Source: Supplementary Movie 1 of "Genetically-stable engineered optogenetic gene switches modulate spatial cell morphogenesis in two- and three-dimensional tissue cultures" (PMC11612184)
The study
The authors put light-responsive gene switches stably into mammalian cell genomes and test patterned illumination for controlling cell behaviour in 2D and 3D cultures.

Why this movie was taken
A flat culture of a CHO-K1 clone carries a blue-light switch designed to drive MLKL-N, a fragment intended to trigger necroptosis. No erythromycin (which blocks the switch) is added; a separate movie is the control with it. A digital micromirror device projects 450 nm light through a 4x objective. Left: overlay of EGFP (constitutive, green), mCherry (read as induced expression; orange-red) and SYTOX Blue (dead-cell nuclei; appears cyan). Right: brightfield with the projected pattern in violet-blue; cyan spots there are probably SYTOX Blue. Pattern: four top rectangles, about 400 x 600 µm, at grey levels 60, 120, 180 and 255 (apparently left to right); letters "hhu" switched on one by one at 10 h intervals; a bottom intensity gradient, apparently strongest at left. One image per hour; printed clock 1 to 34 h. Scale bar 100 µm.

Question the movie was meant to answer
How do cells inside and outside the lit areas behave over time, and does light intensity or start time matter?

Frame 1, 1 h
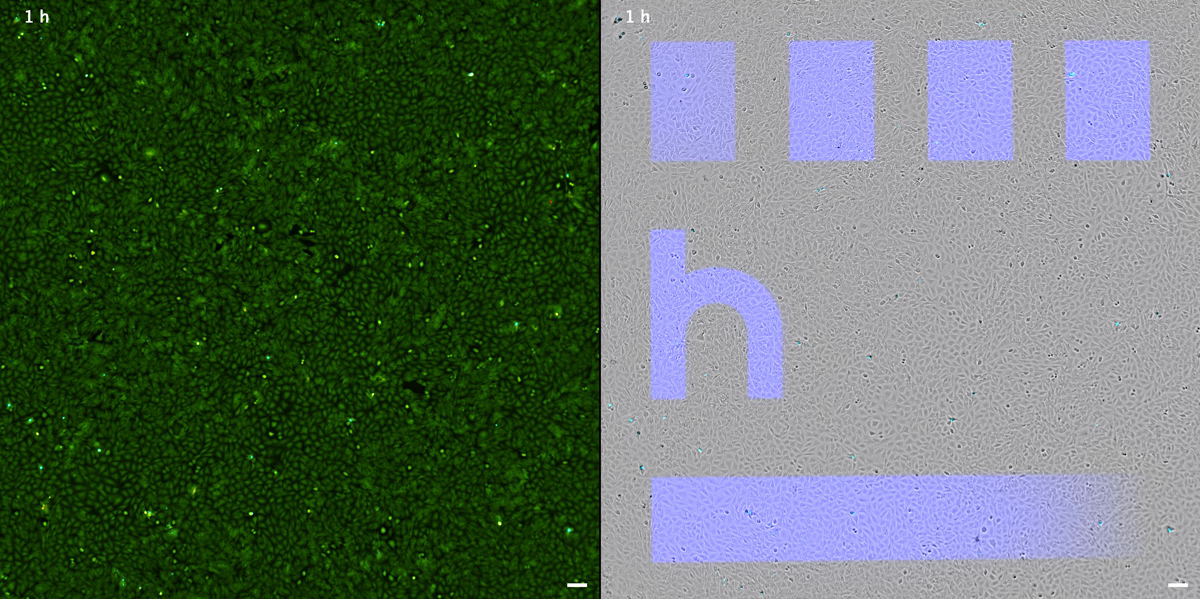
This culture is a nearly confluent sheet of CHO-K1 cells, each carrying a genomic switch meant to turn blue light into transcription. In an established macrolide switch, the bacterial repressor MphR(A) fused to an activation domain binds its operator and switches a promoter on, and erythromycin releases it (PMC2211474); this clone probably makes recruitment of the activation domain depend on blue light. The product, MLKL-N, is the killer domain of the necroptosis effector. In other cells light-clustered MLKL fragments reach the plasma membrane and permeabilise it, and overexpressing the N-terminal fragment alone raises cell death (PMC9709077), which would let SYTOX Blue reach the DNA. Transcription, translation and assembly must come first, so death should lag behind light, with mCherry reporting induction. The rectangles and gradient test dose, while the letters, of which only the first "h" is lit, test start time.

At 1 h the switch has produced no visible response. Spread, tightly packed cells look alike inside and outside the lit areas, and neither mCherry nor SYTOX Blue traces the pattern. EGFP fills the sheet apart from a few small gaps. Scattered SYTOX-positive nuclei lie in both lit and dark areas, so they represent background death. Rounded cells are also scattered throughout; some may be dividing and others dying. The cells awaiting the later letters remain unlit, providing an internal dark control.

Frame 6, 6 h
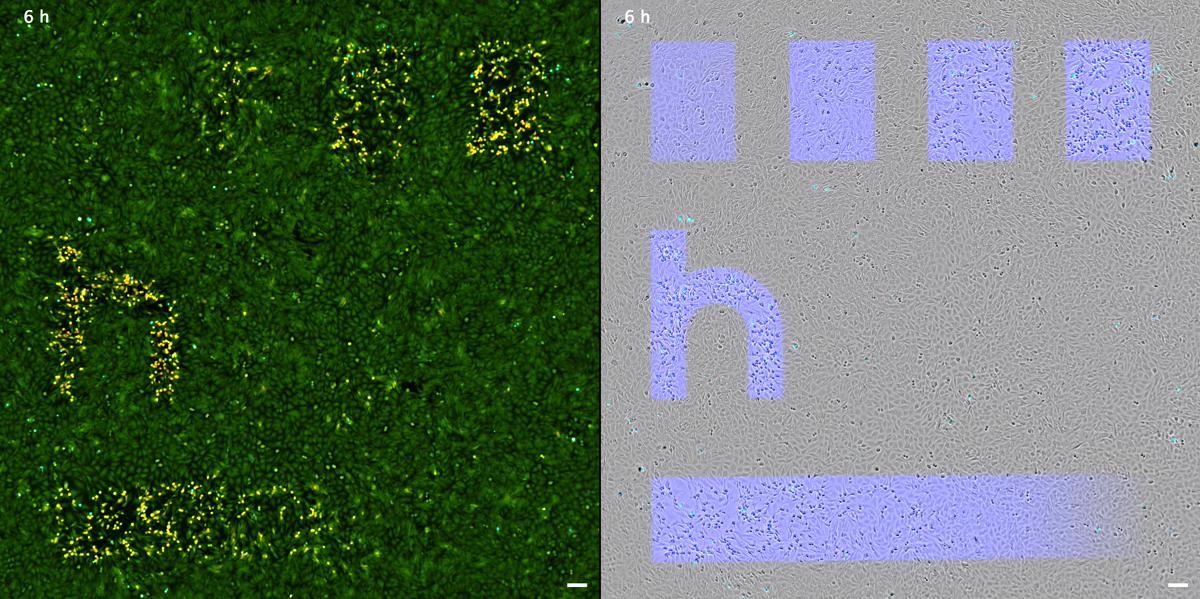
The switch has now driven a light-dependent collapse of cell shape, faster where the light is stronger. Cells in the brightest rectangle begin to change by 2 h and clearly round up by 3 h; the next two rectangles follow at roughly 3-4 h and 5 h, while the dimmest still holds a flat sheet at 6 h. The gradient repeats this order, and the first "h" fills with rounded cells. Stronger light probably brings cells to a damaging MLKL-N level sooner.

Rounded cells pull away from neighbours, opening gaps. Their yellow-to-orange signal shows mCherry rising relative to EGFP, which rounding alone would not change, so it supports induction. Most keep EGFP and few gain SYTOX Blue, so their membranes are probably still largely intact: rounding precedes gross leakage. Cells just outside the patterns and in the unlit letter sites stay spread, arguing against bystander killing so far. Phototoxicity could give the same dose order, but in the separate erythromycin culture cells under the same pattern stay flat and without mCherry over these hours. The light alone therefore does not explain the collapse, with the caveat that the control sheet is sparser.

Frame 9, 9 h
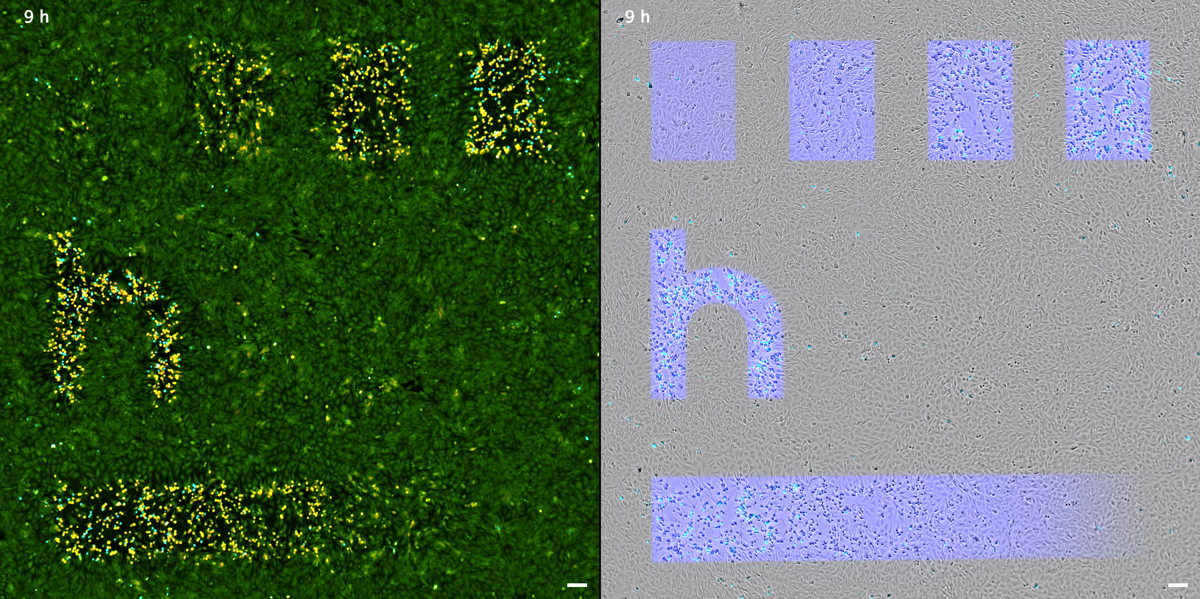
The most strongly lit cells are now moving from rounding to membrane failure. SYTOX Blue-positive nuclei begin to build up in the brightest rectangle and the "h" at 6-7 h, then increase in the third rectangle and the bright end of the gradient by 9 h. In the brightest rectangle this comes roughly 3-4 h after clear rounding. Many of these nuclei lack the surrounding EGFP/mCherry signal, as expected if cytosolic protein escapes when the membrane ruptures. This fits MLKL-N-type lysis, though late apoptosis could also admit the dye. Most rounded cells still exclude it, so neighbours sharing the same light die asynchronously, probably because they differ in MLKL-N level or membrane repair.

Weaker light delays the sequence: rounding spreads down the gradient and through the second rectangle, which has little SYTOX Blue, while the dimmest has only a few bright cells in a mostly flat sheet. Unlit cells beside the "h" stay spread, so lysis is not yet visibly harming neighbours.

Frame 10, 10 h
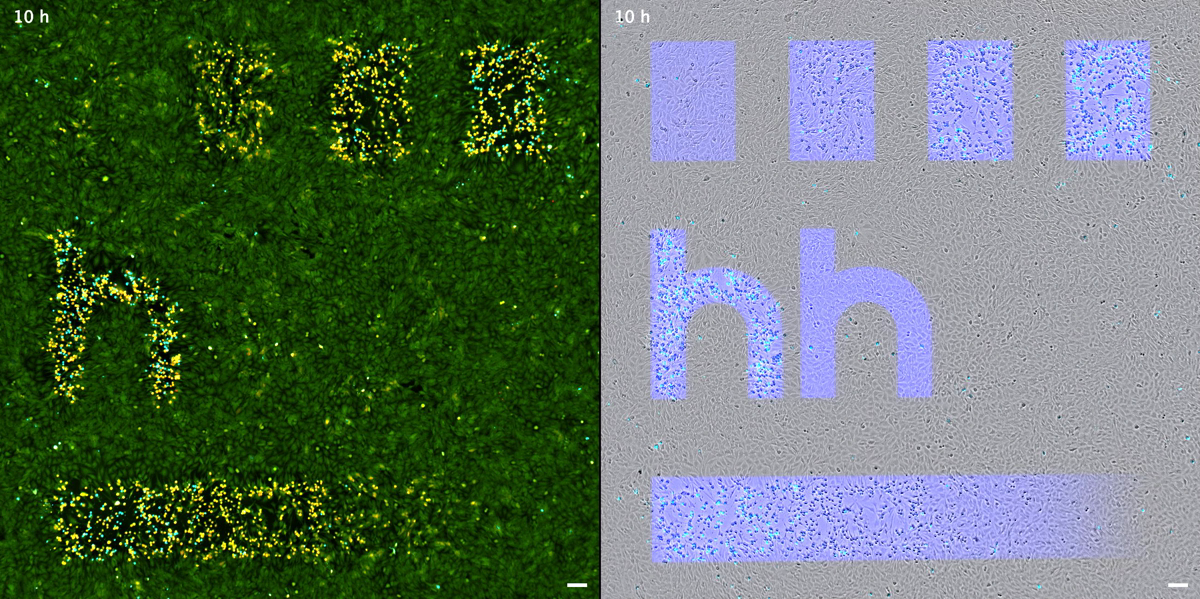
The cells of the second "h" now receive their first light, starting a fresh response clock in the same dish. They are still flat, tightly packed and without patterned mCherry, as expected before much MLKL-N can be transcribed, translated and assembled. The few SYTOX Blue-positive cells there were already present in the dark at 9 h, so they are background death. These cells have shared medium with leaking cells for only about 3-4 h, so their intact sheet argues against a fast diffusible toxin but not yet against a slow one. If the switch responds the same way here, rounding should follow within a few hours and dye entry several hours later.

Meanwhile, membrane failure advances where light began early: more nuclei take up SYTOX Blue in the first "h", with smaller gains in the brightest rectangle and the strong end of the gradient. Many rounded cells still exclude it. The dimmest rectangle remains mostly flat, so its cells are either well behind or below an effective dose.

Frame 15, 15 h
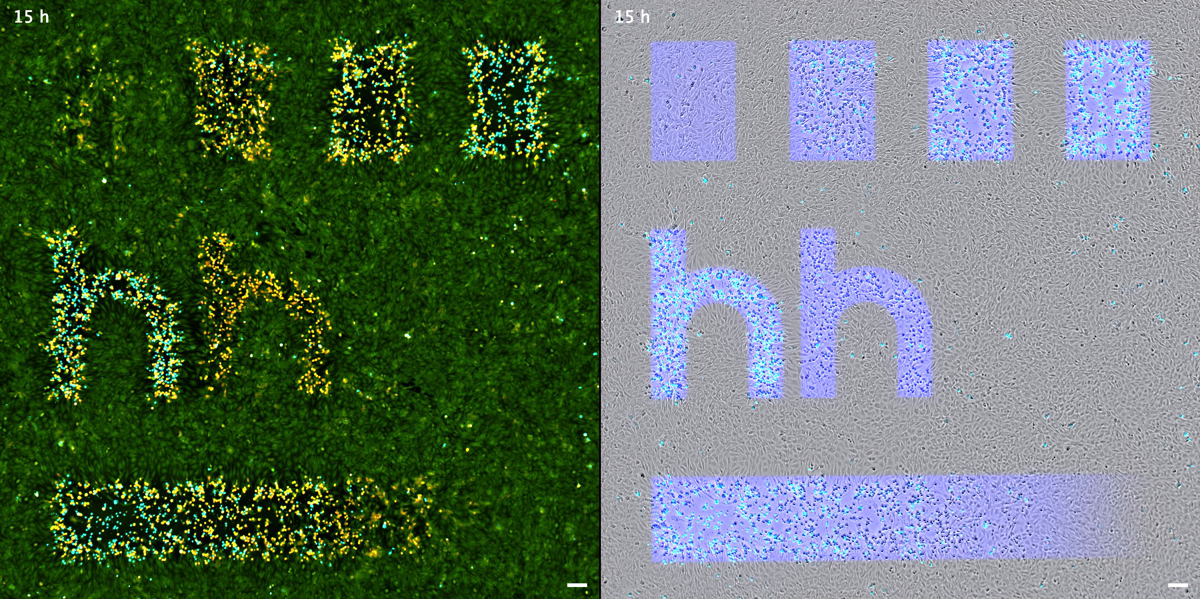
The second "h" restarts the same programme: after about two hours with little change, its cells begin to brighten and round at 12-13 h and fill the letter by 15 h. This is close to the lag at the first light start, so about 10 h of dark waiting has neither triggered nor clearly slowed the switch. Its cells look strongly orange, consistent with fresh mCherry, yet few take up SYTOX Blue, again placing rounding before membrane failure.

Cells lit from the start move further into lysis: SYTOX Blue-positive nuclei become abundant in the first "h" and the brightest rectangle, rise in the third, and remain fewer in the second. Patterned bright cells now appear in the dimmest rectangle, and the response creeps down the gradient, so that dose is slow rather than wholly ineffective.

Unlit cells bordering the first "h" stay attached but stretch toward it with gaps between them, probably because dying neighbours pulled on them or freed space. The third letter's unlit site stays intact.

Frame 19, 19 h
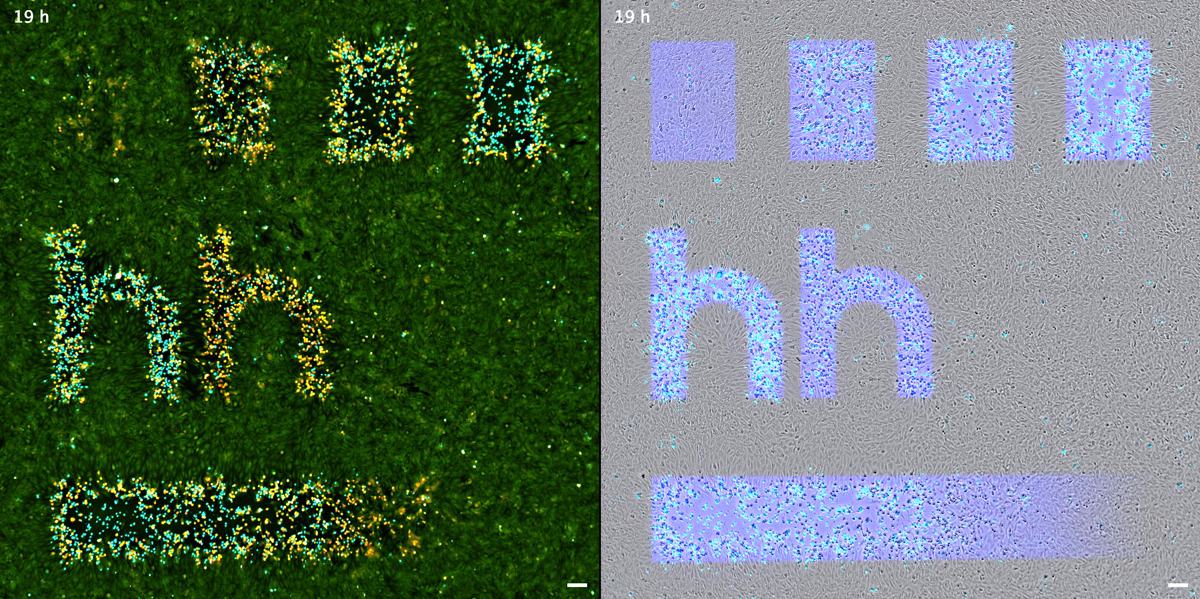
The second "h" is now reaching membrane failure: SYTOX Blue-positive nuclei begin to appear among its rounded, strongly mCherry-bright cells at 16-17 h and are clearly more numerous, especially in the arch and upper stem, by 19 h. First dye entry comes 6-7 h after light onset, close to the first "h", so the rounding-to-leakage delay also seems little changed by the later start.

Dye-positive nuclei also increase in the first "h", the top three rectangles and the gradient. Their interiors hold many nuclei without cytosolic signal, whereas rounded EGFP/mCherry-bright cells persist along the edges, probably because edge cells receive less light or moved in later. Bordering unlit cells stay spread and align toward the cleared areas.

Along the gradient the two steps now separate: the rounding front has hardly moved since 15 h, while dye entry advances behind it, from about 60% to 70% of the bar's length. The dimmest rectangle remains largely flat but gains a small cluster of dye-positive cells. Weak induction there may be balanced in most cells by protein turnover or membrane repair, leaving only a few to die.

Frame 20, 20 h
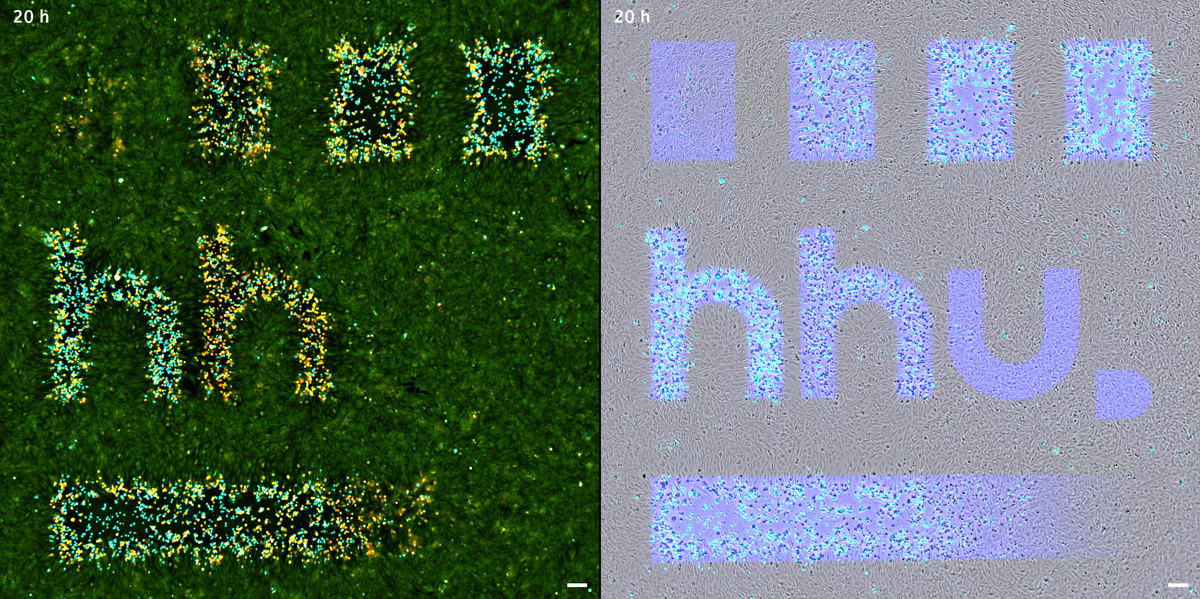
The cells of the "u" and its dot now get their first light, starting a third response clock after about 20 h in the dark. They remain spread and tightly packed, with no patterned mCherry or rounding, as expected before MLKL-N can accumulate. The few SYTOX Blue-positive nuclei there resemble the scattered background seen at 19 h. That this sheet is still intact after about 20 h, some 13 h of them in medium shared with leaking cells, shows little dark leakage of the switch strong enough to kill, and further weakens the case for a toxin spreading through the medium. The arm nearest the second "h" adjoins cells already stretched toward that dying zone, so its edge may start under different tension.

In the second "h", now about 10 h into light, more nuclei take up SYTOX Blue while many rounded, mCherry-bright cells still exclude it, so membrane failure remains asynchronous. The older patterns change little; the gradient's rounding front holds and most cells in the dimmest rectangle stay flat, supporting a low-dose limit for most cells so far.

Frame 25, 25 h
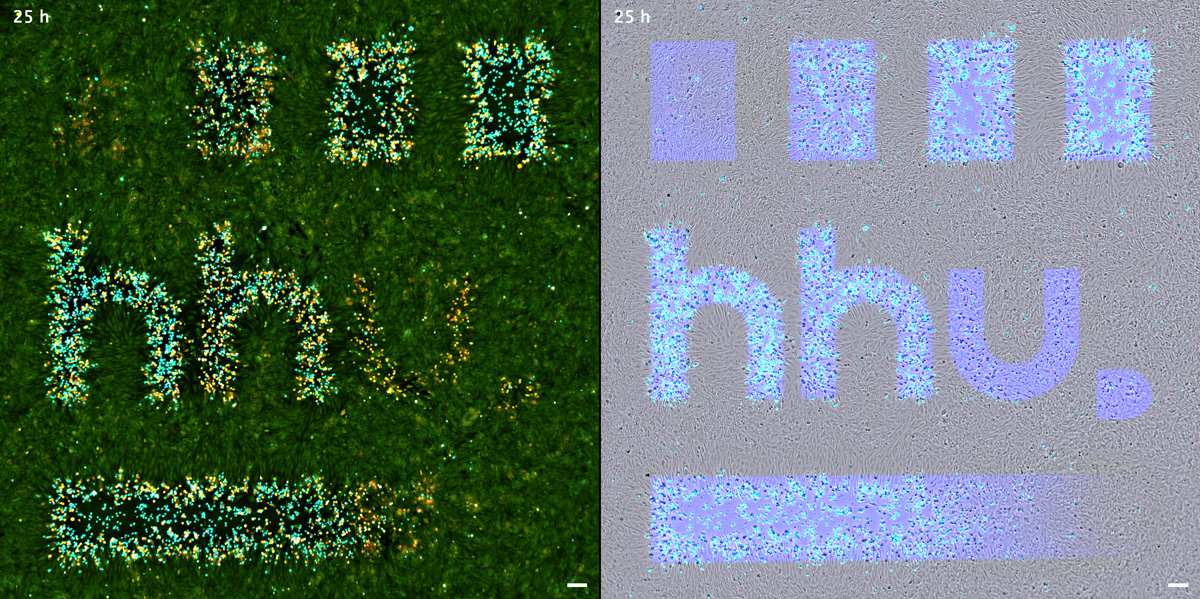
The third start shows the switch still works after about 20 h in the dark, though more slowly than in the second "h". The first bright, rounding cells in the "u" and dot appear at about 23 h and outline both by 24-25 h, with orange signal consistent with new mCherry. After 5 h of light mCherry-bright cells cover about 12% of the "u", against about 21% in the second "h" at the same stage. The first "h" had reached 11% at 5 h and 16% at 6 h, so the "u" is close to it or at most about an hour behind. The three starts therefore differ modestly and without a steady slowing. Local crowding, culture age or uneven light delivery could each shift the pace.

In the second "h", membrane failure becomes widespread as SYTOX Blue-positive nuclei multiply among the rounded cells. They also increase in the second and third rectangles and further down the gradient, where dye entry keeps approaching a nearly fixed rounding front. The dimmest rectangle stays mostly flat with a few more dye-positive cells. Unlit cells under the first arch and around the brightest rectangle remain attached and point toward the cleared zones, suggesting a wound-like response rather than bystander death.

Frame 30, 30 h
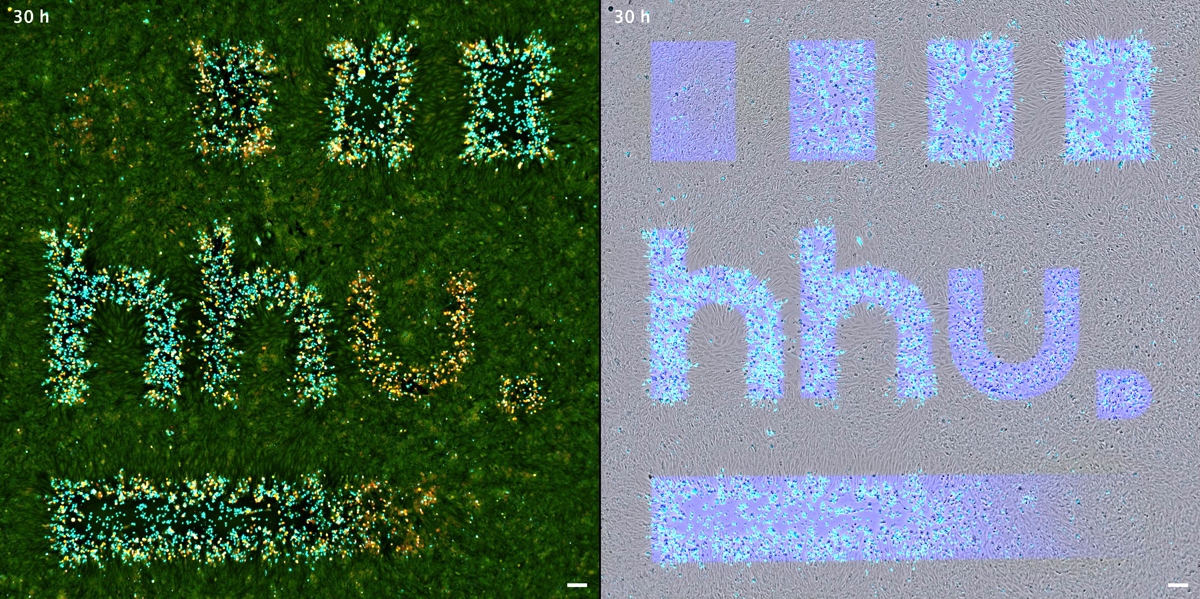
The late-started "u" and dot now complete the rounding phase and are well into the first stage of membrane failure, so their switch is intact. Rounded, mCherry-bright cells fill in the outlines at 26-28 h, 6-8 h after light onset against about 5 h in the second "h". Dye entry is not delayed to match: SYTOX Blue-positive nuclei begin to accumulate at 26-27 h, 6-7 h after onset as in both "h"s, and by 30 h they are about as dense as in the "h"s after 10 h of light. Rounded cells cover roughly a quarter to a third less of the lit area than in the "h"s, so more cells may have stayed flat, or each may be smaller in the older sheet.

The second "h" has nearly stopped gaining dye-positive nuclei. In the dimmest rectangle the sheet stays flat and its bright cells look fainter or fewer, but dye-positive nuclei slowly accumulate, suggesting weak induction that most cells tolerate and a few do not. Unlit cells still orient toward the cleared zones without closing them; any that enter probably trigger their own switch.

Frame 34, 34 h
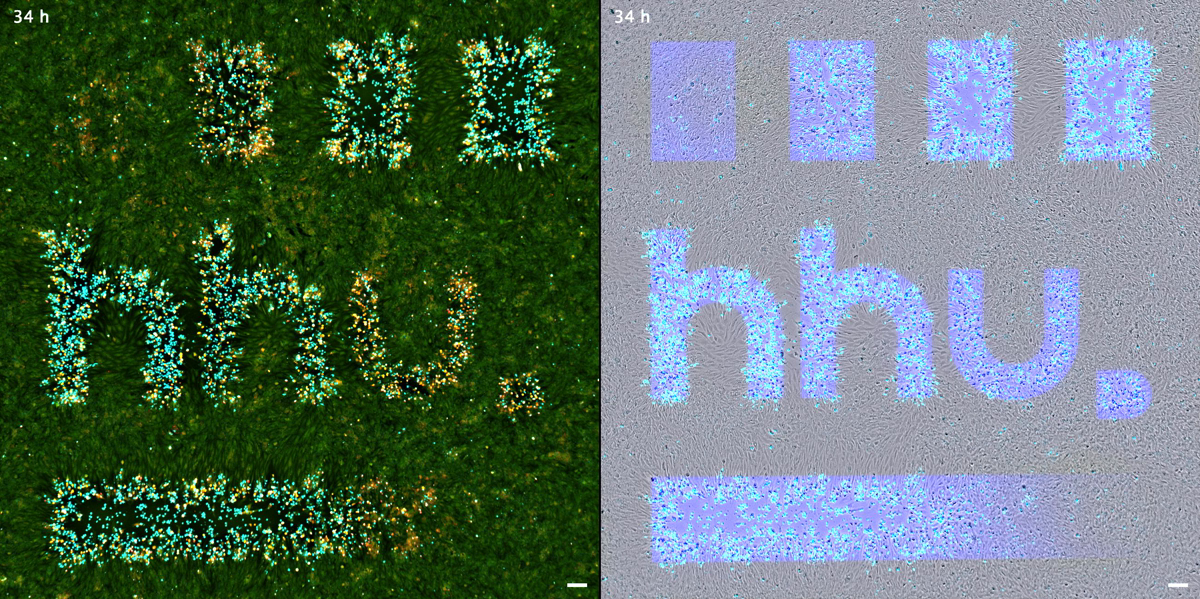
The late-started "u" and dot continue from rounding into membrane failure. SYTOX Blue-positive nuclei increase further from 31 to 34 h, while many rounded, mCherry-bright cells still exclude the dye. After 14 h of light these nuclei are about as dense as in the first "h" at that stage and somewhat sparser than in the second, though their dye signal covers less area than in either. Any slowing is therefore modest and late, and smaller nuclei in a crowded sheet, slower MLKL-N build-up or weaker light delivery could explain it.

The older patterns are near an endpoint, with little further change in the "h"s or brighter rectangles. On the gradient, dye entry has now caught up with the rounding front, at about 85% of the bar's length. The dimmest rectangle stays a mostly flat sheet with a few faint mCherry-bright cells, yet its dye-positive nuclei are about three times as dense as in the adjacent unlit sheet, so this dose kills a small minority slowly. Unlit cells remain mostly spread and oriented toward the dying zones without refilling them. Death therefore stays largely local to the light, and intensity sets its pace more clearly than start time. With erythromycin, cells under the same pattern stay alive, without mCherry and become denser over 34 h, which argues against plain phototoxicity.

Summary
These CHO-K1 cells carry a switch designed to turn blue light into MLKL-N, an intended membrane-lysing fragment. At 1 h the sheet was intact. In the brightest rectangle cells rounded by about 3 h, with later rounding at lower doses. SYTOX Blue then entered nuclei from 6-7 h, clearly visible by 9 h. Rounding with rising mCherry therefore preceded membrane failure, as expected if MLKL-N must first accumulate, and neighbouring cells leaked asynchronously. By 19 h the brighter areas held many dye-positive nuclei without cytosolic signal. The second "h", lit from 10 h, rounded at 12-15 h and leaked from 16-17 h. The "u" and dot, lit from 20 h, first responded at about 23 h, filled in by 26-28 h, leaked from 26-27 h and were still only partly dye-positive at 34 h. Rounding along the gradient nearly stopped advancing by 15 h, while dye entry crept up to that front by 34 h. The dimmest rectangle stayed mostly flat but slowly gained dye-positive cells. Most unlit cells survived; beside the strongly lit areas they stretched toward the dying zones without refilling them.

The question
The movie answers this largely for behaviour and intensity, and partly for start time. Lit cells round and then lose membrane integrity, while unlit cells mostly stay spread (9, 19 and 34 h). Stronger light acts sooner, and the weakest doses spare most cells while killing a few (9 and 34 h). Each letter responds only after its own light begins, and dye entry starts 6-7 h later in all three; the "u" rounds 1-2 h behind the second "h" but about level with the first (19, 25 and 30 h). Waiting up to 20 h therefore has little effect. With one site per start time, culture age, density and light delivery cannot be separated. In the separate erythromycin movie, cells under the same pattern neither round nor gain mCherry, with only scattered background dye, for 34 h, which argues against plain phototoxicity. That sheet began sparser, and neither movie proves MLKL-N necroptosis; detecting MLKL-N at the membrane, or expressing a non-lytic version, would.

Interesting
First, the "u" at 25 h is sparser than the second "h" was after 5 h of light, and its rounded cells never cover as much area as in either "h", yet its dye entry starts on time. Crowding may keep some cells flat or make each rounded cell smaller. I am confident of the difference, not the cause; shuffling letter positions and start times, with fresh medium and density controls, would test it.

Second, unlit cells point toward dying zones, clearly around the first "h" and the brightest rectangle at 25 and 34 h, with no such alignment in the erythromycin movie. Released tension or wound-like migration could cause this, and entering cells may be killed by the light. The alignment is clear, its mechanism speculative. Tracking cells, inhibiting myosin and turning off the light would help.

Third, at 25 and 34 h dye-positive cells fringe the lit edges of both "h"s and the brightest rectangle, reaching roughly 40-60 µm into the dark, while mCherry-bright cells persist at some borders. The fringe grows with time and is barely present around the "u" at 34 h. Scattered light, displaced cells or short-range bystander damage could explain it. I am confident it exists, unsure why. Mixing in switch-free, differently labelled cells and mapping light at the border would separate these possibilities.

